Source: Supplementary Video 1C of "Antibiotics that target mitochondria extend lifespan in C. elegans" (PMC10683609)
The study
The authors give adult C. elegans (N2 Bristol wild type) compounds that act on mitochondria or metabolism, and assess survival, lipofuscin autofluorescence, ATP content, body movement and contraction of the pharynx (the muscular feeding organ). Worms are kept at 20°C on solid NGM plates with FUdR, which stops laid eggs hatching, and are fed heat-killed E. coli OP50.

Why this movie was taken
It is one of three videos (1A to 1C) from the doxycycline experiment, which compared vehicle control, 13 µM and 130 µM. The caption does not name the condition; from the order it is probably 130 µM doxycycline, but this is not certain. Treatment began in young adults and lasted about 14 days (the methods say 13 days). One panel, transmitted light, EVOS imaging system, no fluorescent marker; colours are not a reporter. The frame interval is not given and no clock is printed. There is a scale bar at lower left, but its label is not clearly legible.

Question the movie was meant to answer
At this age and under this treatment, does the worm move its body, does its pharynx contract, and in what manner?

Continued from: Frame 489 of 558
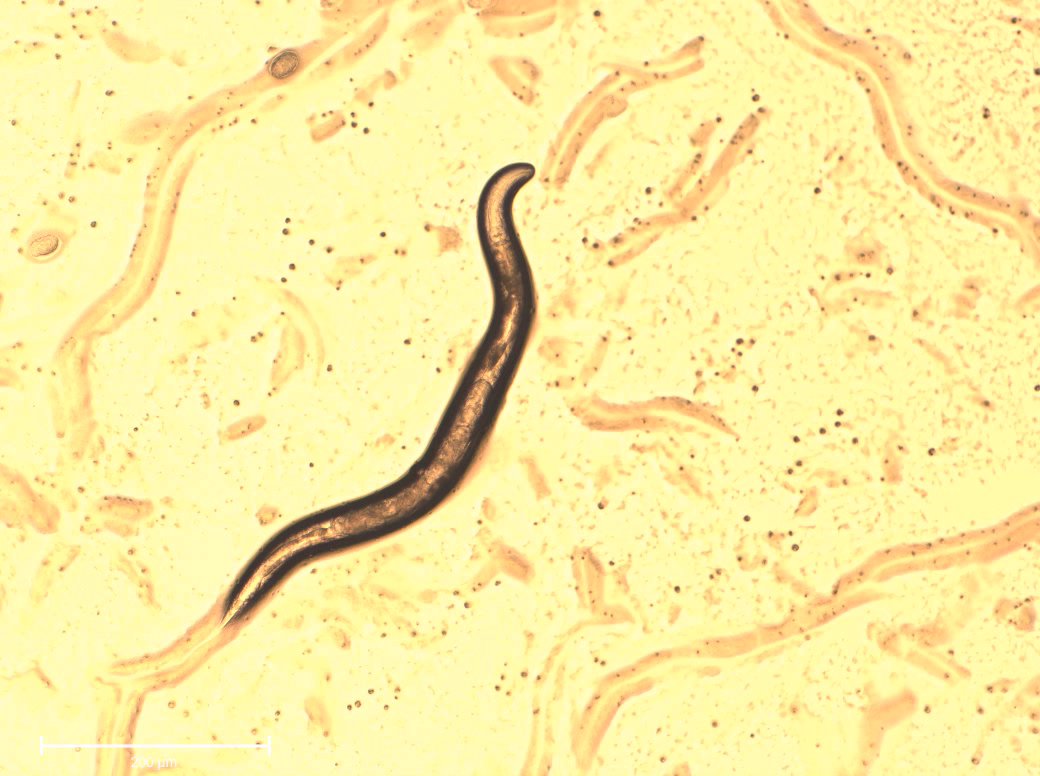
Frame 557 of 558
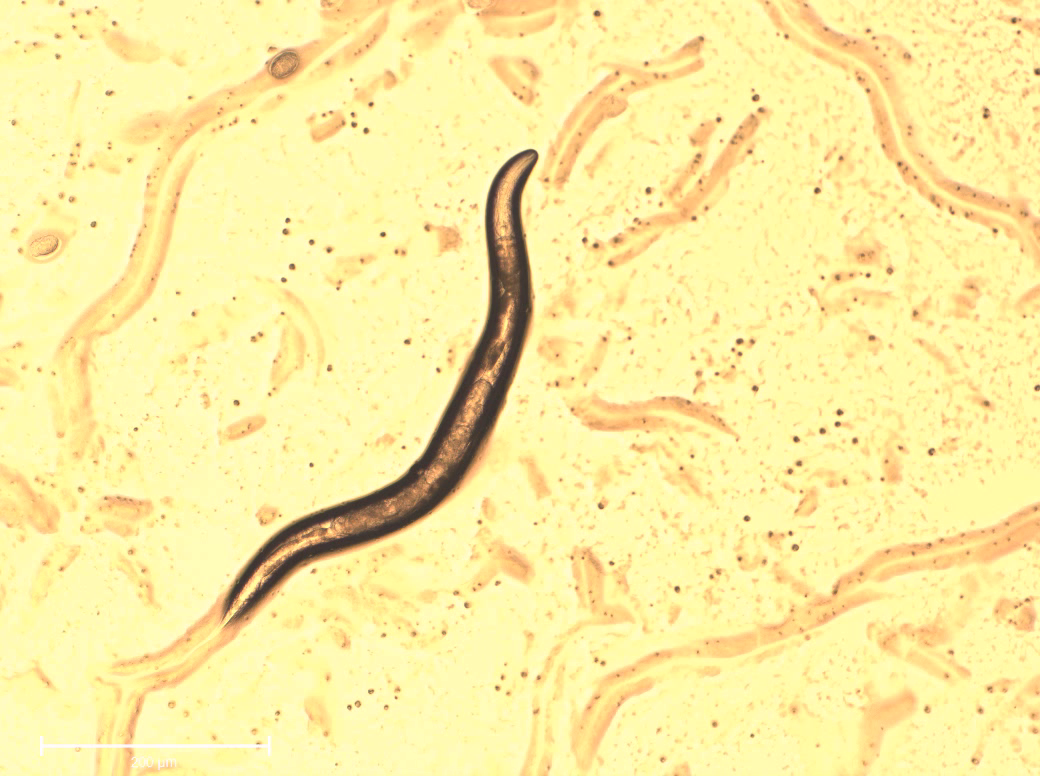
The worm's head motor system completes another side-to-side swing while propulsion is off. The hook on the newer side opens through straight, the head bends mildly toward its formerly usual side, and then it curls back, ending shallower than before. Opposing head muscles thus probably still take turns shortening, and the deeper bends now fall on the newer side, so the side bias I described was temporary. The neck straightens a little, but midbody tissue and tail hold their positions and no wave enters the trunk. This again fits active head motor neurons with little drive to trunk muscle, although stiffness or weakness cannot be excluded.

The pharynx keeps pumping: the grinder, a dark T-shaped mark in the pale terminal bulb, snaps toward the intestine and returns about five times, mostly 9 to 13 frames apart with one longer gap near frame 520.

Overall, this worm can crawl both ways, but only in brief, slow-looking bouts, while head swinging and pharyngeal pumping outlast them. About 40 pumps are visible in all, fastest during the reversal and sparsest around and after the forward crawl. One worm cannot show whether doxycycline, age or ordinary pausing sets that pattern.

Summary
This worm moves when body-wall muscles on opposite sides shorten in turn under motor-neuron control, passing bends along the body against the agar. The pharynx is a separate muscle pump in the head, and it beats throughout. After a quiet start (frames 1–30), the worm backed up until about frame 123. The tail slid into its groove by roughly a tenth of body length in total, with the run fading by frame 183. The head then bent strongly, relaxed and bent again while the trunk rested. A short forward crawl began near frame 235 and ended near 300. Small spurts followed until about 490, and the worm recovered only about half the ground lost. Opposing head muscles went on swinging the head to both sides until frame 557. Meanwhile the grinder in the terminal bulb jerked toward the intestine about 40 times: every 8–12 frames through most of the reversal, sparsely from about 190 to 420, then about every 11 frames. Reversal, forward and head-bending circuits were probably engaged in turn, although no neurons were observed. The frame interval is unknown, so speeds and pump rates per second cannot be given.

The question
The movie answers it for this worm: the body moves and the pharynx contracts. The worm crawls backward (about 30–170) and forward (about 235–300) in coordinated but brief bouts, swings its head repeatedly (from about 140), and keeps its trunk nearly still from about frame 349. The pharynx pumps about 40 times, as brief grinder excursions of about five frames. The rhythm is irregular, with pauses of up to about 40 frames (262–303, 384–420). Pumping persists whether the trunk is still, backing or creeping forward. Opening of the lumen in the front of the pharynx was not resolved. In the companion movie 1A, probably the vehicle control, the grinder shows no excursion over the first 170 frames; in 1B, probably the lower dose, it beats often. That fits better-preserved pumping under doxycycline. However, the worm in 1A crawls forward without a long pause, so pumping and crawling do not rank these worms the same way. Each movie shows one worm, and the conditions are inferred from order.

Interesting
1. The pump and the trunk are decoupled. Pumping is brisk during the reversal, sparse around and after the forward crawl, and brisk again with the trunk nearly parked. The timing is clear, its cause is not. Recording pharyngeal muscle calcium together with crawling in many worms, with touch as a test, would show whether locomotor state gates pumping.

2. A pump normally lasts about 0.2 s in other work (PMC4791602). If that holds here, five frames per excursion would mean about 40 ms per frame and a beat of roughly two to three per second when brisk, below the near 4 per second of rapid pumping. Old or treated muscle may contract more slowly, so confidence is low; the original frame times would decide.

3. A small midbody bump (frames 337, 557), almost 60% of the way from head to tail, may be the vulva, which marks the ventral side. The hooks after the reversal curl toward that side, as in ventrally biased reorienting turns known from other work (PMC3614513). Confidence is low to moderate; higher magnification, and RIV ablation in many worms, would test it.

4. The scale bar seems to read 200 µm, making this worm only a little over 0.5 mm long and the nearby eggs about 30 µm, versus roughly 1 mm or more and 50 µm normally. Both are short by a similar factor, and the worms in 1A and 1B look equally small, so a scale error is likelier than stunting. I am moderately sure; a stage micrometer image would decide.

